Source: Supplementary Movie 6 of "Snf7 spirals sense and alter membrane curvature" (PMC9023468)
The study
The authors use high-speed atomic force microscopy (HS-AFM) to film purified budding yeast Snf7, the major component of the ESCRT-III membrane-remodelling system, assembling into filaments and spirals on artificial lipid bilayers. They vary the shape and stiffness of the support under the bilayer, and how crowded the protein is.

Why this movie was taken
It belongs to the time-lapse set on Snf7 spirals at different positions of a rigid, undulated nanopatterned support (bumps about 150 nm apart) covered with a DOPC/DOPS bilayer. Positions include bump tops (convex), hollows between four bumps (concave) and saddle-shaped regions between neighbouring bumps. Snf7 was added at about 3 µM. There are no cells or fluorescent markers; the signal is surface height, brighter being higher. Two panels show the same area: left, the height image dominated by the bumps; right, apparently the same data with the support topography reduced to show protein detail (not stated for this movie). The printed clock runs from 0 to 408 s, about 2 s per frame. Scale bar 100 nm.

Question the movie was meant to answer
How do Snf7 spirals at different positions on an undulated membrane behave over time, and does their shape, size or position change?

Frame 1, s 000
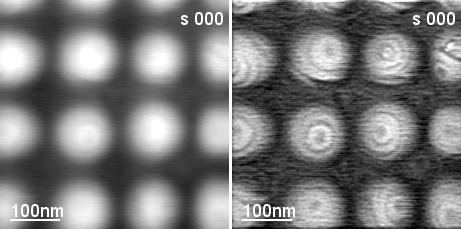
Snf7, the main ESCRT-III subunit of budding yeast, is polymerising here on a bilayer draped over rigid bumps. Activated Snf7 opens to expose a lysine-rich, positively charged surface suited to acidic membranes (PMC4720517), so it binds the negatively charged DOPS. Its monomers join end to end into filaments that, in earlier work on flat bilayers, curl into spirals and have been proposed to store elastic energy like a wound spring. In cells, ESCRT-III acts inside narrow membrane necks, with the ATPase Vps4 extracting and recycling subunits; no Vps4 is mentioned here, so this is probably Snf7 assembly alone. Because the support is stiff, the polymer should be unable to bend it much, so the experiment asks how imposed curvature affects the spirals' shape, size and position.

Assembly is already well advanced at clock zero. Several bump tops carry nested, nearly circular filament turns wrapped around the convex summit. On one central bump a prominent inner ring encloses a small, lower core and is separated by a narrow gap from fainter outer turns. Other bumps show less regular arcs, including a straight, filament-like ridge along a lower flank, so the assemblies are not all alike. The hollows and saddles show no clearly resolved spirals, but weak contrast there means Snf7 cannot be ruled out.

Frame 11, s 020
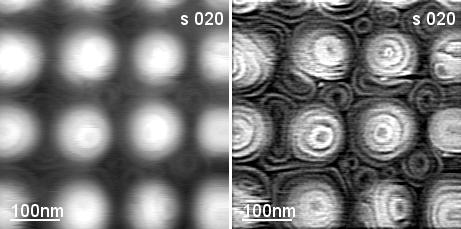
Snf7 filaments now prove to cover the hollows and saddles as well as the bumps, forming a nearly continuous, tightly packed layer of spirals. This is probably not a burst of assembly: the hollow spirals emerge from faint traces at roughly full size and in fixed places, while the bump-top turns sharpen at the same time, as expected if the tip began tracking the surface better.

Spiral shape differs with position. Bump tops carry broad, nearly circular nests, and most hollows hold compact rings some 30–70 nm across. Several saddles hold elongated spirals, including a narrow loop about 150 nm long stretched between two neighbouring bumps. A saddle curves oppositely along its two axes, so a filament there may favour one direction, but crowding could also squeeze it: outer turns of adjacent spirals abut, and those around a lower bump are squared off.

Some spirals sit away from the symmetric point of their site. In the hollow above the loop's end, a D-shaped spiral runs its straight side up the flank of the upper bump, which explains the ridge seen at clock zero. The upper bump's own core lies roughly 20 nm off its summit, and the core on a lower bump lies nearly 30 nm off. Over 20 s the centres stay put, so packing, local curvature or both hold them there.

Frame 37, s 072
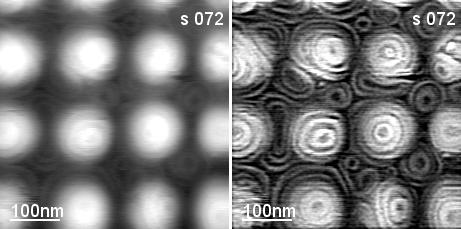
Snf7 spirals now keep their positions but adjust their shape, so the layer is crowded without being frozen. On the lower bump, whose outer turns were squared off at 20 s, the flattened upper side bows into a rounder arch, mostly after about 46 s. The spiral on the bump above it goes the other way: its nearly circular inner ring becomes a tilted oval, and the surrounding turns look more box-like. Filaments probably slide or bend slightly as neighbouring spirals press on one another, though subunit exchange or a filament rearrangement at the core could also contribute. Tip forces on the steep flanks may exaggerate the distortion.

The hollow spirals and the narrow saddle loop keep their places and approximate sizes, and the next bump along keeps its concentric turns. No spiral visibly migrates to a different curvature. This favours local reshaping within fixed territories, but cannot separate confinement by neighbours from anchoring by curvature.

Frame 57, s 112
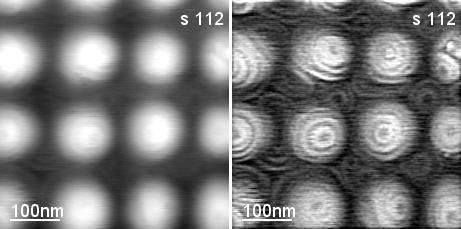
The Snf7 layer most likely stays assembled and in place through this interval, although its hollow and saddle spirals almost vanish from view. They fade together from about 98 s, across unrelated sites, and faint rings persist in several of the same hollows at 112 s. The fine turns on the bumps lose sharpness at the same time. Disassembly would more likely proceed spiral by spiral and leave gaps, so the tip is probably tracking the surface less closely, the reverse of the change before 20 s.

The spiral described as box-like at 72 s becomes rounder as this happens: it stays squared through about 98 s, then shows nearly circular nested turns by 112 s. The timing suggests that lighter tip contact let an elastic filament spring back, although genuine relaxation of the polymer remains possible. On the upper bump, the straight strand along the lower flank does not change. It is the raised side of the D-shaped hollow spiral, so it stays visible even while the rest of that spiral is lost to view, which is direct evidence that the spiral is still there. Spiral centres on the bumps still hold their positions.

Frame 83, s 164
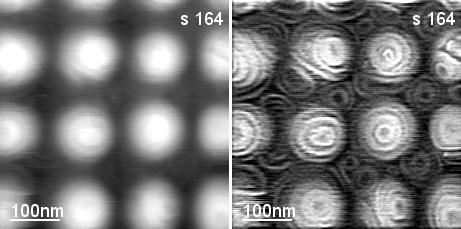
The Snf7 layer stayed assembled in the hollows and saddles: their spirals are almost lost at 120–130 s, then return together from about 138 s, and by 164 s they are clear again at similar sizes. Chance reassembly of so many spirals near their old positions is unlikely, which strengthens the case that the tip had lost the low ground. The straight flank strand of the D-shaped hollow spiral stays visible throughout, another sign that polymer never left.

Not every spiral returns to exactly the same point. The round spiral in the upper-right hollow comes back about 8 nm nearer the middle of its hollow, while the concentric bump spiral has stayed within about 2 nm. The shift is small, but it moves the spiral from an eccentric place toward the lowest, most symmetric one. Curvature could favour this, or neighbours could have made room.

The bump-top spirals differ in how easily they deform. The one that rounded by 112 s keeps a round core until about 138 s, then flattens into a sideways oval as the hollows reappear, which fits reversible bending under tip force but could also be filament sliding. Its neighbour stays concentric throughout, perhaps because its turns are more evenly packed.

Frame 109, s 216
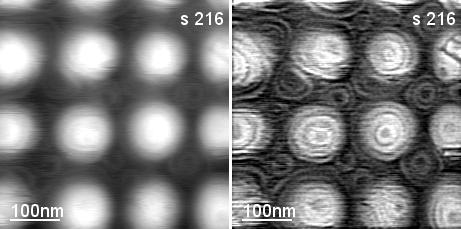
Snf7 now rearranges in one place: an elongated saddle loop gives way to a compact spiral. At 164 s the loop spans the saddle between two bumps, with its ends reaching into the hollows on either side, and its lower end already curls into a tilted, compact hook. The far arc fades from about 188 s and is last traceable, faintly, near 204 s. By 212–216 s small nested rings about 45 nm across sit where the lower end was, with no clear loop across the saddle. Other hollow spirals stay sharp, so general loss of tip tracking is unlikely. The polymer probably retracted along the saddle and coiled at the edge of the hollow, relieving the strain of lying along a saddle. Breakdown and replacement is not excluded, because the intermediate turns are streaky and unresolved.

The D-shaped spiral in the hollow by the vanished end shows clearer inner turns, perhaps using freed space, but keeps its straight side on the bump's flank. The upper-right hollow spiral finishes shifting, about 12 nm in all, to the middle of its hollow. The oval bump-top spiral regains rounder outer turns while the hollows remain clear, so tip force alone is a weak explanation for its shape changes.

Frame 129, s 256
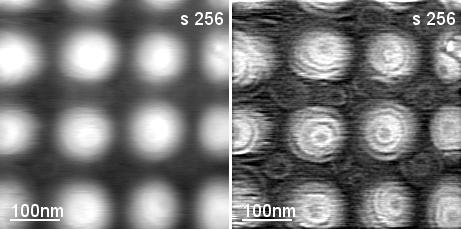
One Snf7 spiral now leaves a bump's flank and settles in its hollow. Until 242 s the D-shaped spiral keeps its straight side on the lower flank of the upper bump. By 248–250 s that strand is gone, and a nearly round spiral of similar size lies in the hollow, its centre about 20 nm nearer the middle. The change takes a few seconds, and the hollow is visible before and after, so lost tracking does not explain it. The spiral probably slid off the slope as a unit, since its size is conserved.

The upper bump's own spiral recentres over the same period. Its core had sat about 20 nm off the summit; roughly half of this shift occurs near 216 s and the rest between 240 and 252 s, when its lower turns also become smooth arcs. The two spirals had shared the flank, so release of mutual crowding is likely, with curvature perhaps choosing where each came to rest.

The compact ring from the former saddle loop also rounds up and moves about 8 nm deeper into its hollow by 250 s, and no lasting loop returns. On the middle-row bump the oval core tightens into a smaller, rounder ring by 242–256 s. The lower bump's disordered texture gives way to nested turns by about 236 s. Fading of the hollows at 230 and 256 s is probably tip tracking, because they recover in between.

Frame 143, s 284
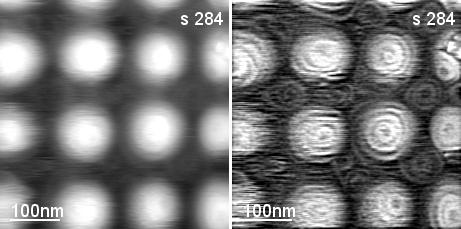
Snf7 becomes hard to resolve in one neighbourhood while the rest of the layer stays organised. The compact spiral in the hollow beside the left-hand bumps is still a closed ring at 276 s, but from 280 s mostly streaks remain there. The adjoining edge bump loses its clear arcs from about 270 s, and the small round core on its neighbour blurs from 274 s, leaving less distinct nested turns at 284 s. Hollow spirals farther right show sharper concentric turns, so layer-wide disassembly or general tracking loss is unlikely. The streaks run along the tip's scan lines and are strongest toward the left edge, so filaments moving faster than the line scan or a local tip disturbance would explain them; breakdown is not established.

The spiral that left the upper bump's flank stays round, showing clear concentric turns near the middle of its hollow, and the flank strand does not return. That move was therefore lasting. The upper bump's core also stays close to its summit. New, nearly straight strands at its lower edge lie elsewhere and follow the scan direction, so they need not mean that the filament has straightened again. The next bump along the middle row stays concentric.

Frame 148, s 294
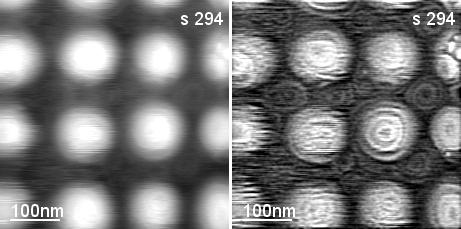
Snf7 loses resolvable order on two more bumps while most hollow spirals hold. On the lower bump beneath the concentric one, the core has sat well to one side of the summit; it is still there at 286 s, but by 290–294 s its turns break into short, irregular pieces with no clear centre. A hollow spiral just above stays in place, and the concentric bump's turns remain sharp, so the whole layer has not come loose. Filament on this summit is probably rearranging, although a local tip disturbance could blur it too.

The middle-row core loses its clear turns and becomes streaky, and the hollow on the left also stays streaky. These streaks run along the scan lines, so they could be filaments moving between successive lines rather than lost polymer. The concentric bump's inner rings are more clearly separated from its outer turns.

In the lower-right hollow, a broad nest of turns, its outer outline roughly 80 nm across, remains traceable through 294 s, although the inner ring is plainer than the outer turns in some frames. The spiral above it stays sharp and in the middle of its hollow. No hollow spiral visibly changes place.

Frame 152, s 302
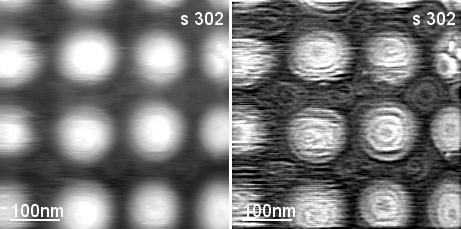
Snf7 on the lower bump comes back into order with its spiral re-centred. Through 298 s the summit carries short, irregular pieces; by 300–302 s nested turns surround a core close to the bump's middle, roughly 25 nm from where the core sat before the disorder. The turns now wrap the summit nearly evenly. An elastic filament freed to slide could settle on this symmetric position within seconds, which fits better than disassembly and regrowth. Neighbours giving way, rather than curvature alone, could have allowed it.

Turns also become traceable again on the middle-row bump, where arcs wrap the upper and lower flanks by 302 s although the core remains irregular. That spiral had probably not come apart, and either fast filament motion or a brief tip disturbance could have hidden it.

In the lower-right hollow, broad turns are still traceable around the ring at 296 s, but mainly a small ring is visible from 298 s. The outermost filament may have detached or shortened, though weak contrast could hide it. The hollow above stays ringed. The concentric bump spiral keeps its centre, with inner turns looking slightly squared from about 300 s.

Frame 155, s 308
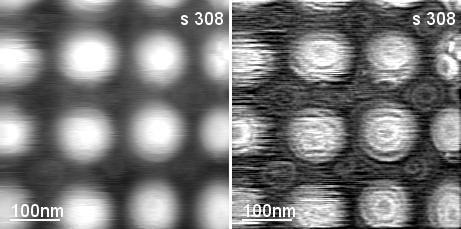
Snf7 still occupies the left-hand hollow neighbourhood: a broad, flattened closed outline, roughly 65 nm across, is traceable in the lower-left hollow. It begins as partial arcs at 304 s and is clearer at 306–308 s, while curved turns also reappear on the edge bump above it. This is where the saddle loop's successor had coiled as a ring about 45 nm across, so the spiral is probably the same one, now broader and lying deeper in the hollow. Return within about 4 s is easier to explain by filaments becoming resolvable again than by new assembly. What sits inside the outline is unclear, so its inner turns may have been rearranged, and whether it added filament or merely loosened cannot be told.

The bump just below and to the right loses its traceable turns at 306–308 s, so legibility varies from site to site. On the upper bump the strands at the lower edge become less distinct, with the core still near the summit. The lower-right hollow keeps its small ring, the lower bump keeps its newly centred nest, and the concentric bump spiral keeps its centre without squaring further.

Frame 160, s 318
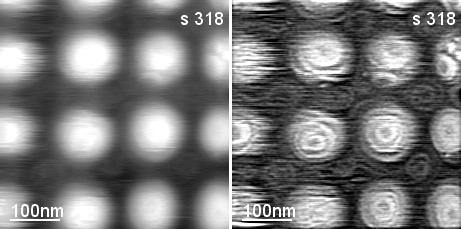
Snf7 regains an ordered core on the middle-row bump that had been irregular since about 294 s. A small ring emerges at 310 s, is clear but squared by 312–314 s, and looks rounder at 316–318 s, with nested turns around it. The core sits off-centre, toward the bump's lower side, with more widely spaced turns above. Re-coiling or sliding of existing filament could give this arrangement within seconds; better tip contact may sharpen it but would not readily explain the changing core shape.

In the upper-right hollow, concentric rings persist to about 314 s, then become fainter and broader, while a short arc stands out on the adjoining bump's lower flank. A filament may have shifted between them, but no transfer is resolved. The lower-right hollow shows a clearer, larger ring by 316–318 s, about 50 nm across, still without the outermost turns that reached some 80 nm at 294 s. Straight strands are distinct again at the upper bump's lower edge. The next bump along the middle row stays concentric, the lower bump keeps its centred nest, and no whole spiral visibly changes place.

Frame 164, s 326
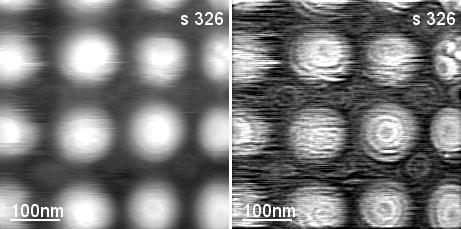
Snf7 on the middle-row bump loses its ordered core again, only about 10 s after it formed. The off-centre ring is clear at 318 s, breaks into less distinct arcs at 320–322 s, and gives way to fine streaks by 324–326 s. The streaks follow the tip's scan lines, so they do not show straight filaments; turns that shift between one line and the next would leave the same texture. The neighbouring bump keeps its round inner rings and sharp outer turns, so general loss of tip tracking cannot explain this. Having become disordered and recovered in place before, the spiral is probably mobile rather than depolymerised, with local tip disturbance still possible.

On the upper-right bump, the short flank arc persists to about 322 s and is lost among similar streaks by 326 s, although fine curved turns remain near the summit. Rings in the adjoining hollow are legible again at 322 s while the arc is still there, which weakens the 318 s idea of a filament shifting between them. The lower-right hollow stays ringed, and no whole spiral visibly changes territory.

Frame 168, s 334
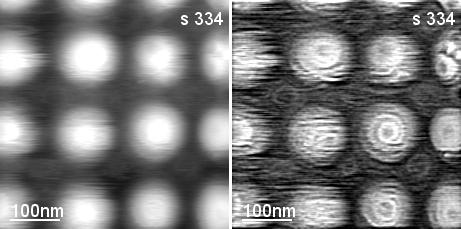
Snf7 on the disordered middle-row bump does not re-form its ordered core in this interval. Short, broken arcs come and go, and by 334 s a few curved pieces sit off-centre toward the lower right, without a closed ring. Polymer clearly remains on the summit, so this spiral has probably stayed loosened or mobile for about 10 s, against only a few seconds in the earlier recovery. Its concentric neighbour keeps its centre and nested turns, so the disorder is still local.

On the lower bump beneath that neighbour, the inner turns reorganise: the closely nested rings seen at 326–328 s give way by 330 s to a more prominent, slightly squared inner ring set apart from the outer turns, and this lasts to 334 s. Inner filament may have slid or re-coiled, though changing tip contact could accentuate the gap. The upper-right hollow's rings blur after 328 s and the lower-right hollow's fade at 334 s; with contrast so weak there, neither establishes loss. No whole spiral visibly changes territory.

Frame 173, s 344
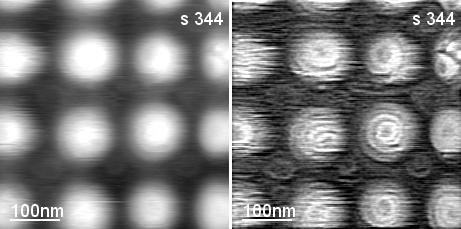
Snf7 regains ordered cores on two bumps that had been disordered. On the middle-row bump, the broken arcs join into nested curved turns by 338 s and form a flattened, off-centre core toward the lower right at 344 s. At 310–318 s the core lay directly below the middle, so this one has formed roughly 20 nm to the side: the filament does not return to a single fixed point. On the upper-right bump, a dim, rounded core is discernible from about 334–338 s and is a clear ring by 344 s, off-centre toward the upper left. Re-coiling or slower motion of existing polymer explains this more easily than new growth.

The concentric neighbour keeps its outer turns while its inner ring becomes squarer from about 340 s, so even the steadiest spiral may be flexible at its core. The lower bump's prominent inner ring narrows into a taller oval by 342–344 s, still close to the bump's middle. The lower-right hollow stays ringed, supporting the 334 s caution about its fading, and the lower-left hollow's flattened outline returns at 342–344 s.

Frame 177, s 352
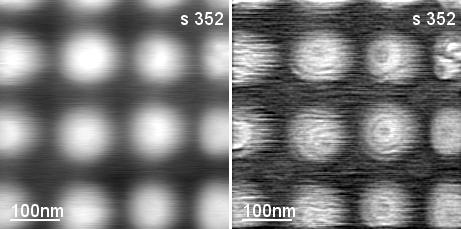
The Snf7 layer probably stays assembled here, although it becomes harder to see. Rings in the lower hollows persist to about 348 s, are very faint at 350 s and are essentially lost by 352 s, while fine turns soften on nearly every bump. Such a layer-wide fade fits looser tip tracking better than simultaneous disassembly of separate spirals.

The concentric bump spiral's squared inner ring becomes rounder from about 346–348 s and is a small, nearly circular ring by 350–352 s, around the same centre. Its rounding begins while hollow rings are still visible, so its core filament may have relaxed or slid, with lighter tip force perhaps helping later. The squaring noted at 344 s was therefore brief and reversible.

The upper-right bump keeps its re-coiled, off-centre ring throughout, so that arrangement has lasted at least 8 s. The middle-row bump's flattened core holds to 348 s, then fades to partial arcs on the same side; with contrast falling everywhere, this does not establish renewed loosening. No whole spiral visibly changes territory.

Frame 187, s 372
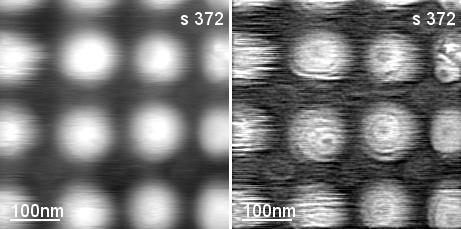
Snf7 on the middle-row bump winds back into an ordered spiral, with its core again toward the lower right. Only fine, indistinct turns are traceable at 356–358 s. Nested arcs gather around that off-centre point by 362 s, and a small closed ring stands there from 366 to 372 s. This is close to where the flattened core lay at 344 s, though not to the core of 310–318 s, which sat directly below the middle. Surviving outer turns may bias where the filament re-coils, making regrowth from scratch unlikely.

The concentric neighbour keeps its centre, but its prominent inner ring, clear through 362 s, gives way by 366–372 s to a smaller core with more evenly spaced turns. Inner filament probably slid or tightened.

Rings return in the lower hollows from about 358–362 s and in the upper-right hollow by 366–368 s, supporting lost tip tracking rather than disassembly at 352 s. A bold turn wraps the upper bump's lower edge. The upper-right bump's off-centre ring becomes less distinct but remains traceable, and no whole spiral visibly changes territory.

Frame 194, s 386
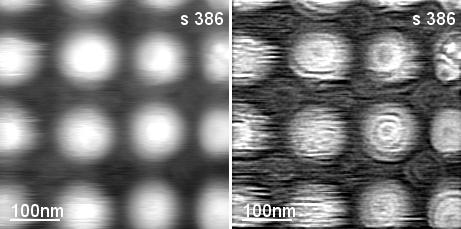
Snf7 on the middle-row bump loses its ordered core soon after winding up. Its small closed ring is indistinct by 374 s, leaves only faint arcs at 376 s, and gives way from about 380 s to fine texture that largely follows the scan lines. Meanwhile hollow rings and the neighbouring spirals sharpen, so poor tracking across the layer cannot explain the loss. Repeated ordering and disorder in one place suggests a mobile filament whose turns often shift faster than the scan can follow, although local tip disturbance remains possible.

The concentric neighbour's inner ring is taller and slightly squared at 380–384 s, then rounder at 386 s, separated from the outer turns by a clear gap. Its inner filament probably bends or slides while the outer turns hold. The upper-right bump's off-centre ring is clear again, so that arrangement has probably lasted over 40 s.

The lower-right hollow shows broad nested outlines, roughly 75 nm across, so outer turns missing since about 300 s are visible once more, whether regrown, rewound or merely detectable again. Their diamond shape points into the surrounding saddles and could reflect either curvature or packing against neighbours. No whole spiral visibly changes territory.

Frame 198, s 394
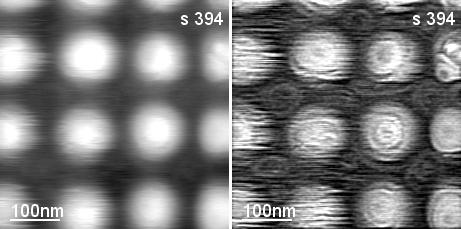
Snf7 on the middle-row bump stays mostly loosened, with the first signs of order returning late. Fine texture persists through 390 s, then short curved pieces gather off-centre toward the lower right at 392–394 s. This is the side where the core has re-formed before, but no closed ring is visible yet. Polymer that remains on the summit is probably beginning to bend back into a coil, though this could be a passing arrangement.

The concentric neighbour keeps its centre and outer turns. Its inner ring stays prominent but varies slightly in outline, consistent with a flexible core inside steadier outer filament. The upper-right bump's off-centre ring also persists, so that coil has probably lasted about 50 s, showing that neighbouring bumps differ in how long an ordered core survives.

Flattened or rounded outlines remain in the left-hand hollows. The lower-right hollow's nested turns blur by 394 s, which alone does not establish loss. No whole spiral visibly changes territory.

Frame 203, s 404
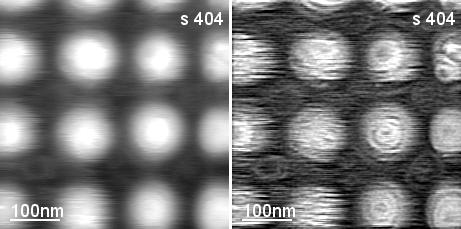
Snf7 on the middle-row bump fails to complete its coil. The curved pieces seen at 394 s form a flattened, off-centre core toward the lower right at 396 s, but this breaks up by 398 s, leaving fine, slanting texture through 404 s. The 394 s note's beginning of re-coiling was therefore a passing arrangement, probably because mobile filament did not settle into a stable core.

The concentric neighbour shows that even a persistent spiral has a mobile interior. Its inner ring becomes more prominent and sits slightly toward the lower left at 398–400 s, then gives way to tighter, spiral-like turns by 402–404 s, while the outer turns hold. Inner filament may be sliding or re-coiling.

The lower-left hollow, where the saddle loop's successor coiled, holds a nested ring roughly 65–70 nm across, clearest at 398–402 s and close to the middle of the hollow. That conversion has thus lasted to nearly the end. The upper-right bump keeps its off-centre ring, now for about 60 s, whereas rings in the upper hollows fade, which weak contrast could explain. The upper bump's lower edge becomes streaky. No whole spiral visibly changes territory.

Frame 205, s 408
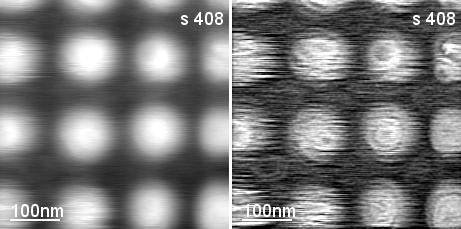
Snf7 on the middle-row bump starts to coil again as the movie ends. Slanting texture at 404 s bends into partial arcs by 406 s, and by 408 s curved turns surround a small core toward the lower right, where cores also formed at 344, 366–372 and 396 s. Surviving filament or a local feature of the bump may bias where it winds. After the failed attempt at 396 s, this core's stability is unknown.

The concentric neighbour's tight, spiral-like inner turns give way to a rounder, more evenly spaced nest around the same centre, probably through inner filament sliding. The upper-right bump keeps its off-centre ring. Rings in the lower hollows are traceable at 406 s but fade by 408 s, more likely through weaker tip tracking than loss.

Over the whole movie, the lasting changes share a direction: spirals move toward the symmetric points of the relief. A saddle loop became a spiral in a hollow, a flank-riding spiral dropped into its hollow, another shifted about 12 nm to its hollow's middle, and two off-centre bump spirals moved toward their summits. Curvature would favour this, but loosening of the crowded layer could have permitted it, and the movie alone cannot separate the two. The middle-row and upper-right bumps, whose cores end off-centre, are exceptions.

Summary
Snf7, the main ESCRT-III subunit, polymerises on negatively charged membrane into filaments that curl into spirals. Here it coated a bilayer over rigid bumps. Bump-top spirals were present at 0 s, and by 20 s spirals were visible in hollows and elongated ones in saddles, probably because tip tracking improved. Field-wide fades near 112–130 s and 350–352 s were probably lost tracking, since the spirals returned at or near their old places.

The crowded layer then rearranged. Between about 164 and 216 s a saddle loop some 150 nm long gave way to a 45 nm spiral in the adjoining hollow, where a broader ring remained at 402 s. At 242–250 s a D-shaped spiral left a bump's flank and became round in its hollow, while that bump's own spiral moved toward the summit. A lower bump's spiral re-centred around 290–302 s. From about 290 s the middle-row bump repeatedly lost and regained its core. Filament sliding, bending or subunit exchange could drive these changes; individual filaments were not followed.

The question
Shape, position and probably size all change with site and time. Bump tops carry broad, nearly circular nests, hollows mostly compact spirals, and some saddles elongated ones (20 and 164 s). The lasting moves are toward symmetric points of the relief: from saddle to hollow (164–216 s), from flank to hollow by about 20 nm (242–250 s), within the upper-right hollow by about 12 nm (112–186 s), and toward the summit on two bumps, by about 20 nm (208–252 s) and 30 nm in all (210–302 s). The concentric bump spiral barely moved, so drift is not the cause. Size is less certain: the saddle loop's successor broadened from about 45 to 65 nm (216 and 308 s), and the lower-right hollow's outer turns came and went (294, 308 and 386 s), where contrast is weak. The movie cannot show whether curvature drove the moves or loosening neighbours permitted them, and tip force may contribute.

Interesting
First, the saddle loop's conversion suggests that filament lying along a saddle is strained and coils in a hollow when it can. Confidence is high that the loop was lastingly replaced, but low on mechanism, because the steps are unresolved and this is one event. Counting conversions at different Snf7 densities and saddle curvatures would help separate curvature from crowding.

Second, the flank-riding spiral and the bump spiral beside it both became more symmetric at nearly the same time (216–252 s), suggesting that neighbours had held each other off-centre. Confidence is high for the movement and moderate for the coupling. Human CHMP4B, related to Snf7, prefers flat or positively curved membrane (PMC7260177), so settling in both hollows and summits may reflect symmetry and packing rather than one preferred curvature. Sparse spirals on the same pattern would test this.

Third, the middle-row core formed below centre at 310–318 s, then toward the lower right at 344, 366–372, 396 and 408 s, with streaky, unresolved periods between. The streaks follow the scan lines, so fast filament motion and local tip disturbance both remain possible. Confidence is moderate in the recurrence and low in its cause. Repeating this with varied tip force and scan direction, and mapping the bare support, would help distinguish them.

